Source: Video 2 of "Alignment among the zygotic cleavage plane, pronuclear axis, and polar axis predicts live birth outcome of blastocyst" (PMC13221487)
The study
The authors retrospectively review time-lapse footage of human zygotes made by conventional IVF or ICSI. They compare three directions in each zygote: the line through the two pronuclei just before they fade, the polar axis (set by the second polar body or, if its extrusion was not filmed, by where the female pronucleus emerged), and the first cleavage plane. They relate these to outcome after single blastocyst transfer.

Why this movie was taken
As example footage for reading these axes. One unstained human egg is filmed in greyscale in an Embryoscope+ incubator (label: Well 3). Its insemination method is not stated. The system records 11 focal planes; one view is shown. Single panel, 8 frames; printed clock 7.4 to 8.8 h. The paper gives 10 min imaging intervals. No scale bar.

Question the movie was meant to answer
What structures can be seen in and around the egg during this window, where are they, and do their positions or appearance change?

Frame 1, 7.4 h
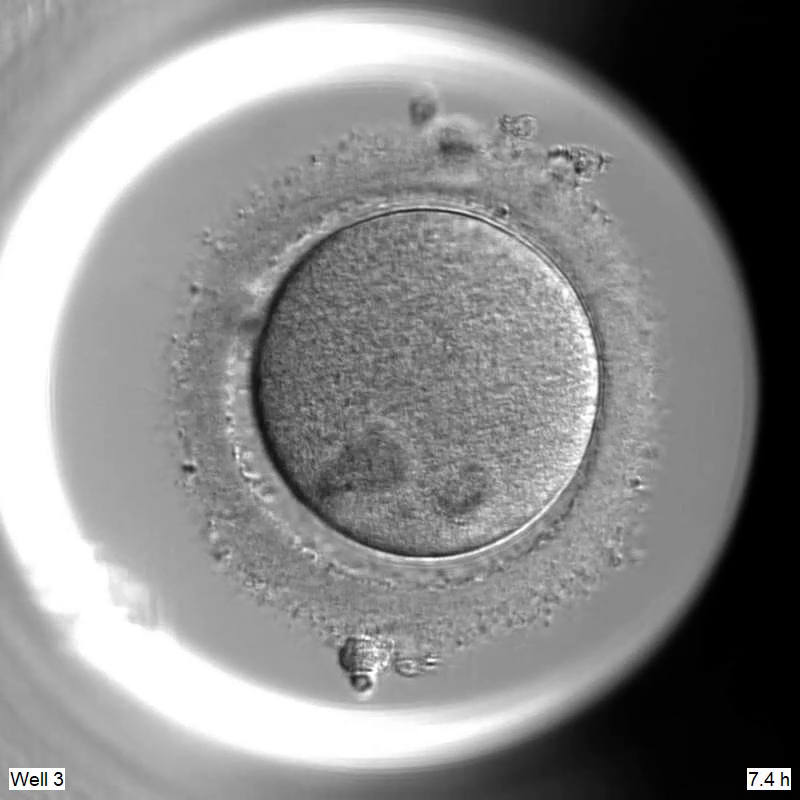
A human egg is being followed through the hours after insemination, when sperm entry would normally make it finish meiosis II, extrude a second polar body and package the maternal and paternal chromosomes into two pronuclei. These later move together, and their alignment, with the polar axis, can be compared with the first cleavage plane. This stretch can inform only the early part of that reading: where the polar bodies and any pronuclei lie.

At 7.4 h the egg is a single, uncleaved round cell with evenly granular cytoplasm and a smooth membrane. A narrow perivitelline space separates it from the thick zona pellucida, whose rough outer surface carries small clumps, probably leftover cumulus or corona cells.

The egg shows two blurred, darker bodies in one half, near the cortex: a larger one with a tapered extension toward the membrane, and a smaller, rounder one. They could be polar bodies lying above or below the egg, out of focus, since none is distinct in the perivitelline space at its rim. Forming pronuclei are also possible, because in other human zygotes they commonly appear around this time, but neither body has a crisp envelope or clear nucleolar precursors. Fertilization therefore cannot be confirmed from this frame alone.

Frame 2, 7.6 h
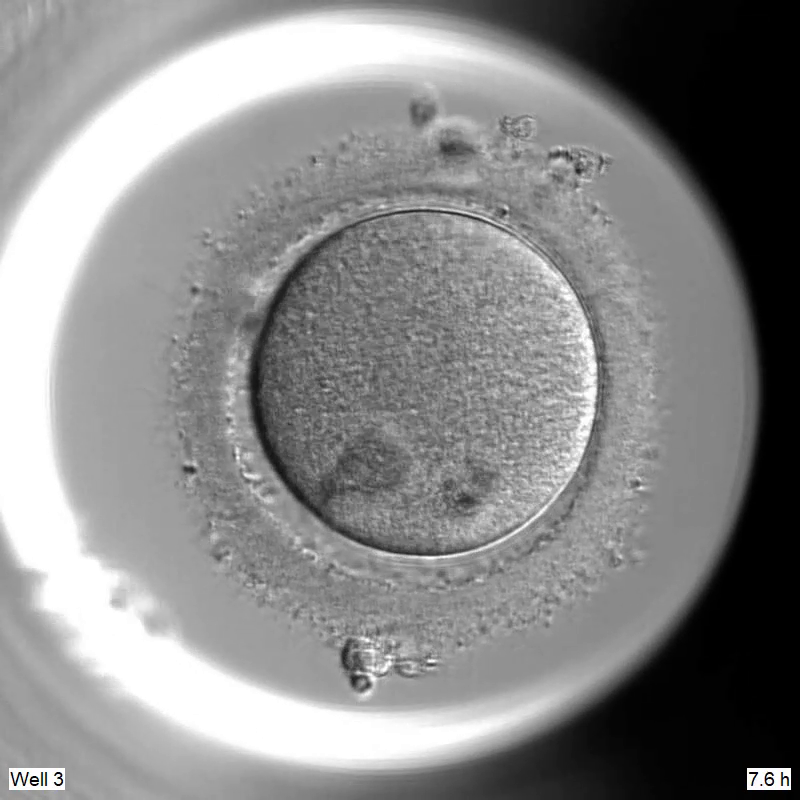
The egg stays in the same stage over this interval, a single cell with no cleavage furrow, no new body in the perivitelline space at its rim, and an unchanged round outline. Its cortex is therefore not visibly contracting in this view.

The only hint of activity is in the smaller dark body, which goes from a rounded patch to a more broken one with a few darker spots, while staying in nearly the same place. The larger body keeps its position and its tapered extension toward the membrane, though its edges remain diffuse. If these are polar bodies above or below the focal plane, the smaller one may have changed shape or tilted slightly. If it is a forming pronucleus, the spots could be nucleolar precursors, but no nuclear envelope outlines them. A small focus shift could also produce this change, so one interval does not separate these readings. The two bodies have not visibly moved toward each other.

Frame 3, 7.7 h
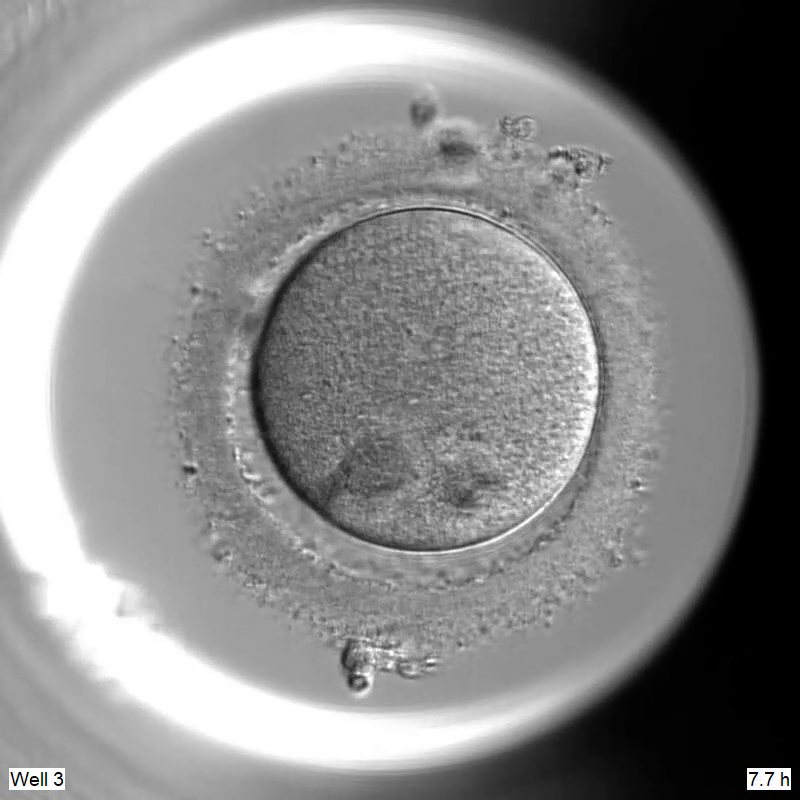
The egg's surface is drawing back from the zona along a broad arc beside the two dark bodies. Over this interval the membrane there retreats by about 1.3% of the egg's diameter, most strongly midway between the bodies and not at the tip of the larger one's extension, while the opposite margin moves slightly toward the zona. The egg is therefore partly shifting and partly flattening inside a zona that stays put, and no local groove or furrow forms. A weak contraction of cortical actomyosin or a small tilt of the egg could do this; the movie reports neither directly.

The extension of the larger body looks darker and more sharply bounded. The smaller body has lost its separate dark spots and is now a smoother, wedge-shaped smudge in the same place. That weakens the idea that the spots were nucleolar precursors, although a small focus change could also hide them. Neither body shows a nuclear envelope or has moved clearly toward the other, and no polar body has appeared at the rim.

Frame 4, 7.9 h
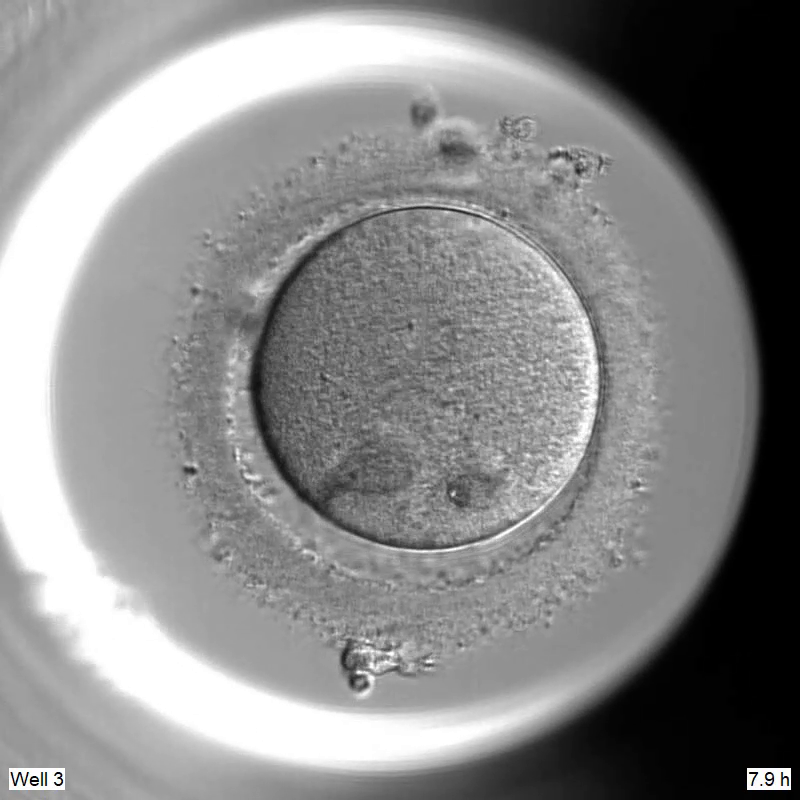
The egg stays round and uncleaved, and its membrane retreats a little further from the zona along the arc between the two dark bodies, to about 2.3% of the egg's diameter since the start, while the opposite margin bulges slightly outward. The flattening remains broad and shallow with no groove, so it fits a small shift or general relaxation in shape better than a local furrow such as polar body extrusion would need.

The two dark bodies keep their places but their outlines differ. The larger one looks flatter and more elongated, still tapering toward the membrane. The smaller one now has a compact dark spot with a bright, refractile point on the side facing the larger body, and a paler smear trailing away from it. A refractile granule fits a polar body, which often contains vesicles or begins to fragment, somewhat better than a nucleolar precursor. Two polar bodies lying over or under the egg would therefore explain the pair, but an inclusion in the cytoplasm or an early pronucleus remains possible, as neither body has an envelope. A small focus change could also sharpen the spot, so these outlines do not show that the bodies are actively changing shape. The bodies remain apart.

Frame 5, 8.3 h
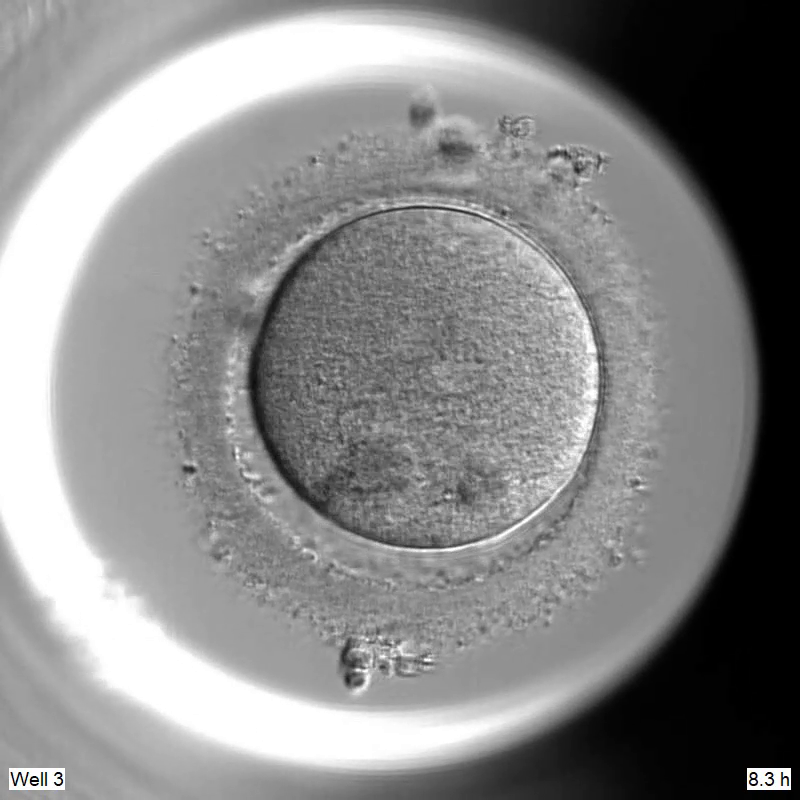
The egg is probably beginning to show a pronucleus: a pale area has appeared near its centre during this interval of roughly 25 minutes, where the cytoplasm was evenly granular at 7.9 h. It is smoother than its surroundings and edged on one side by dark granules, as expected where a re-forming nuclear envelope starts to exclude organelles from around the chromatin. It lies well away from the two cortical bodies. In about a quarter of human zygotes in one series the male pronucleus was first seen centrally [PMC8620661], so this position is plausible. No complete envelope or nucleolar precursors are visible, so organelles clearing around a sperm aster, or a structure moving into focus, remain possible.

The egg is still one round, uncleaved cell with no polar body at its visible rim. Both dark bodies keep their places but lose definition. The larger is a patchy shadow still reaching toward the membrane, and the smaller a dark spot with a faint bright point on the side facing its neighbour. Neither has gained an envelope or moved toward the other, so no pronuclear approach is visible. The pair still fits polar bodies above or below the egg, with early pronuclei not excluded.

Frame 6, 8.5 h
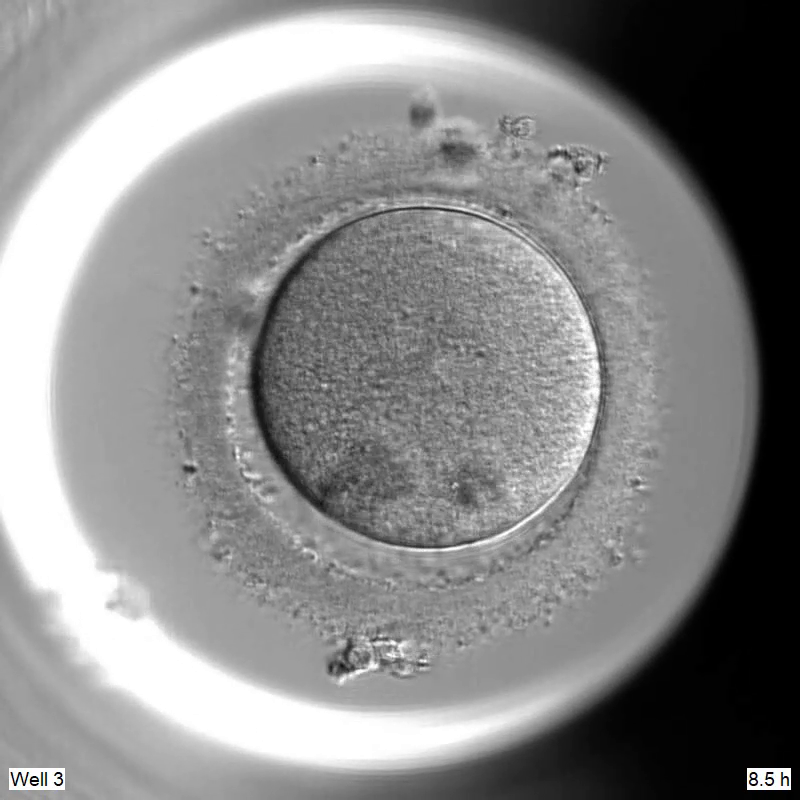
The egg keeps its pale central area between 8.3 and 8.5 h, which makes a passing fluctuation of the cytoplasm less likely and fits a pronucleus beginning to form. The area is bordered by dark granules on the side away from the cortical bodies and merges into the cytoplasm on the other, so no closed envelope can be traced, and no nucleolar precursors stand out.

The egg is still one uncleaved cell with no polar body at its visible rim. The two dark bodies keep their places and spacing, the larger still tapering toward the membrane. The bright point beside the smaller one lies about 4% of the egg's diameter from where it was, farther from the membrane, so if it is one granule it is mobile, as an inclusion or vesicle could be.

Outside the egg, one clump of probable cumulus or corona cells rearranges, its stacked round bodies becoming one rounded body with a dark lobe to the side. Marks on the zona stay put, so the zona has not rotated. Living cells crawling or blebbing could do this, as could loose remnants shifting.

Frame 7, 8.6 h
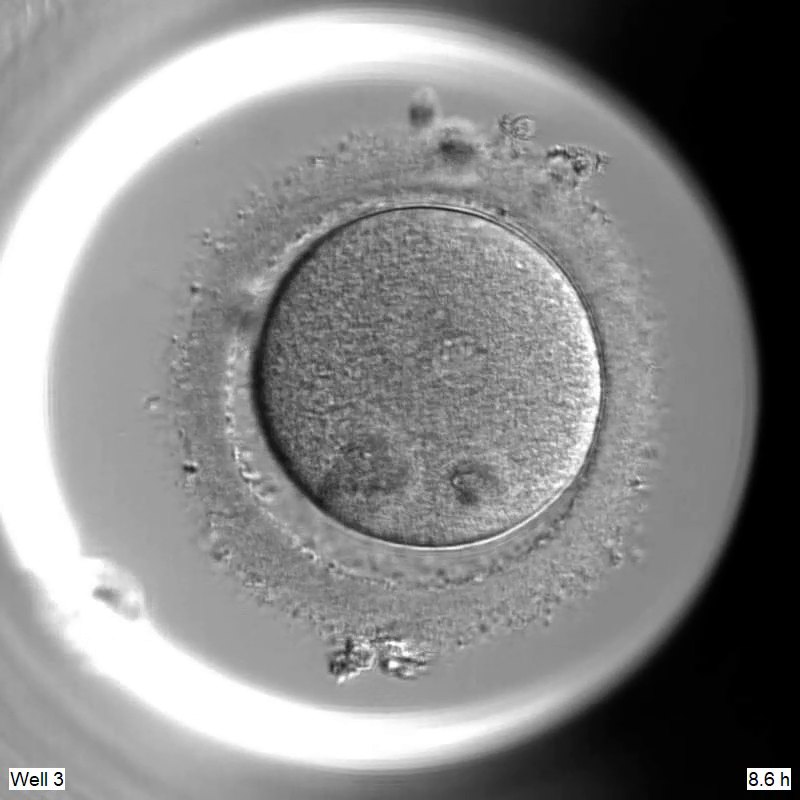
The egg's central area now looks rounder, a pale, coarsely grained disc about one seventh of the egg's diameter across, with dark granules around part of its edge. Its persistence since 8.3 h in nearly the same place, and this rounder form, strengthen the reading of a young pronucleus whose envelope is re-forming around decondensing chromatin. Its boundary is still incomplete and clear nucleolar precursors are lacking, so an organelle cluster or clearing is not excluded. Only one such disc is visible in this plane, so two pronuclei, and hence normal fertilization, cannot be confirmed.

The cortical bodies stay in place but are better defined. The larger looks rounder and mottled, while the smaller has a sharp oval outline beside its dark spot, at the side where the bright point lay, which fits a polar body or vesicle but could also be an early pronucleus.

Outside the zona, the rearranging clump now separates into two clusters, a likely detached cell at the well wall changes shape, and a small hooked particle has newly arrived beside the zona, so material around the egg is still mobile.

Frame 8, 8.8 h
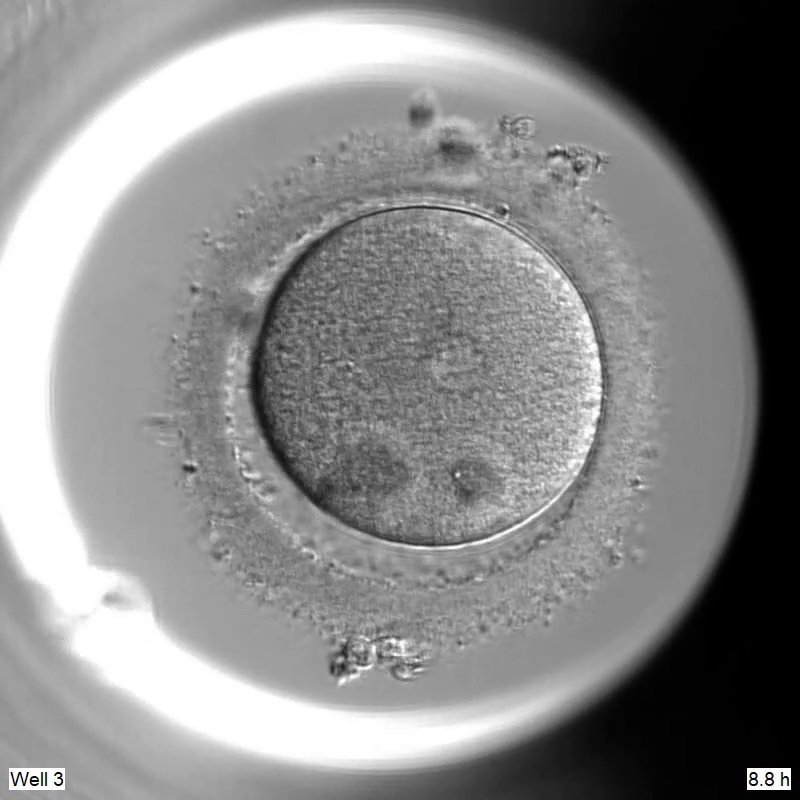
The egg keeps the pale central disc through this last interval, in the same place, with its lower edge and some bordering dark granules still traceable. It does not fade, so a young pronucleus remains the likeliest reading. It has not matured visibly either: the boundary is incomplete, clear nucleolar precursors are missing, and no second disc has appeared, so an organelle cluster or clearing cannot be ruled out.

The cortical bodies keep their spacing. The smaller loses its sharp oval outline and shows a refractile point again on the side facing the larger, a little farther from the membrane, which fits a mobile inclusion or vesicle. Polar bodies above or below the egg remain plausible. The membrane beside the pair now lies about 3.5% of the egg's diameter farther inward than at 7.4 h, so the shallow flattening has lasted and slowly increased. A tiny particle near the egg's rim is clearer, as it was at 7.4 h, but seems too small for an intact polar body.

Outside, the clump of probable cumulus cells and the likely cell at the well wall are still rearranging. Beside the zona, the small hooked particle gives way to a streaked blur nearby, possibly a moving sperm or loose remnant. The egg ends uncleaved, with normal fertilization unconfirmed and no pronuclear axis to read.

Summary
After sperm entry, a human egg normally finishes meiosis II, expels a second polar body, and packages the maternal and paternal chromosomes into two pronuclei that later come together. This movie covers only 7.4 to 8.8 h, and the egg stays a single, uncleaved cell inside its zona throughout. Its main event is a pale, rounded area that appears near the centre between 7.9 and 8.3 h and persists to 8.8 h, reaching about one seventh of the egg's diameter. It is probably a young pronucleus, although its edge stays incomplete and no clear nucleolar precursors are seen. Two dark bodies keep their places near the cortex in one half of the egg, the larger tapering toward the membrane. From 7.9 h the smaller shows a bright point facing the larger in most frames. The bodies do not approach each other or gain a clear envelope. They could be polar bodies above or below the egg, but inclusions, out-of-focus debris or early pronuclei remain possible. The membrane beside them slowly draws back from the zona. Outside, probable cumulus cells rearrange, most clearly from 8.3 to 8.5 h.

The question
The movie answers this partly. Every frame shows the egg, perivitelline space, zona and attached clumps, with the two cortical bodies at nearly constant spacing. Their outlines vary between frames, but focus could explain much of that. Three changes stand out: the central disc (from 8.3 h), the membrane's retreat beside the bodies (mostly from 7.6 to 7.9 h) and the rearranging outer clump. A small particle at the rim is present from the start. Whether the cortical bodies are polar bodies is unresolved: in the study's other movie both polar bodies are bright and refractile at the rim, and a fainter dark smudge over that egg is already present hours before its second polar body forms. No polar body extrusion, second pronucleus, pronuclear alignment or cleavage is shown, so none of the study's axes can be read securely.

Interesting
The central disc could be a pronucleus forming or organelles clearing around sperm-derived microtubules. Confidence in a pronucleus is moderate: in the study's other movie a similar pale patch, first distinct at about 8.5 h, becomes an unmistakable pronucleus over the next hours. A central first position is known for about a quarter of male pronuclei [PMC8620661], but one disc does not reveal its parental origin. The remaining focal planes and later frames should show whether it gains an envelope, nucleolar precursors and a partner; in donated research eggs, live DNA and microtubule labels could separate the readings.

The egg draws back from the zona beside the cortical bodies by about 3.5% of its diameter between 7.4 and 8.8 h, while the opposite margin moves outward by about 1%. The area of the outline falls by only about 1%, so a shift and change of shape explain this better than fluid loss. Confidence is good for the movement and low for its cause; mild cortical contraction and a small tilt both fit, and outlines from all focal planes would separate them.

The streak beside the zona at 8.8 h could be a motile sperm, and the rearranging clumps living cumulus cells. Confidence is low for the sperm and moderate for real movement in the clumps. Second-scale imaging would reveal flagellar beating or cell crawling, and viability dyes on removed cells would separate living cells from loose remnants.

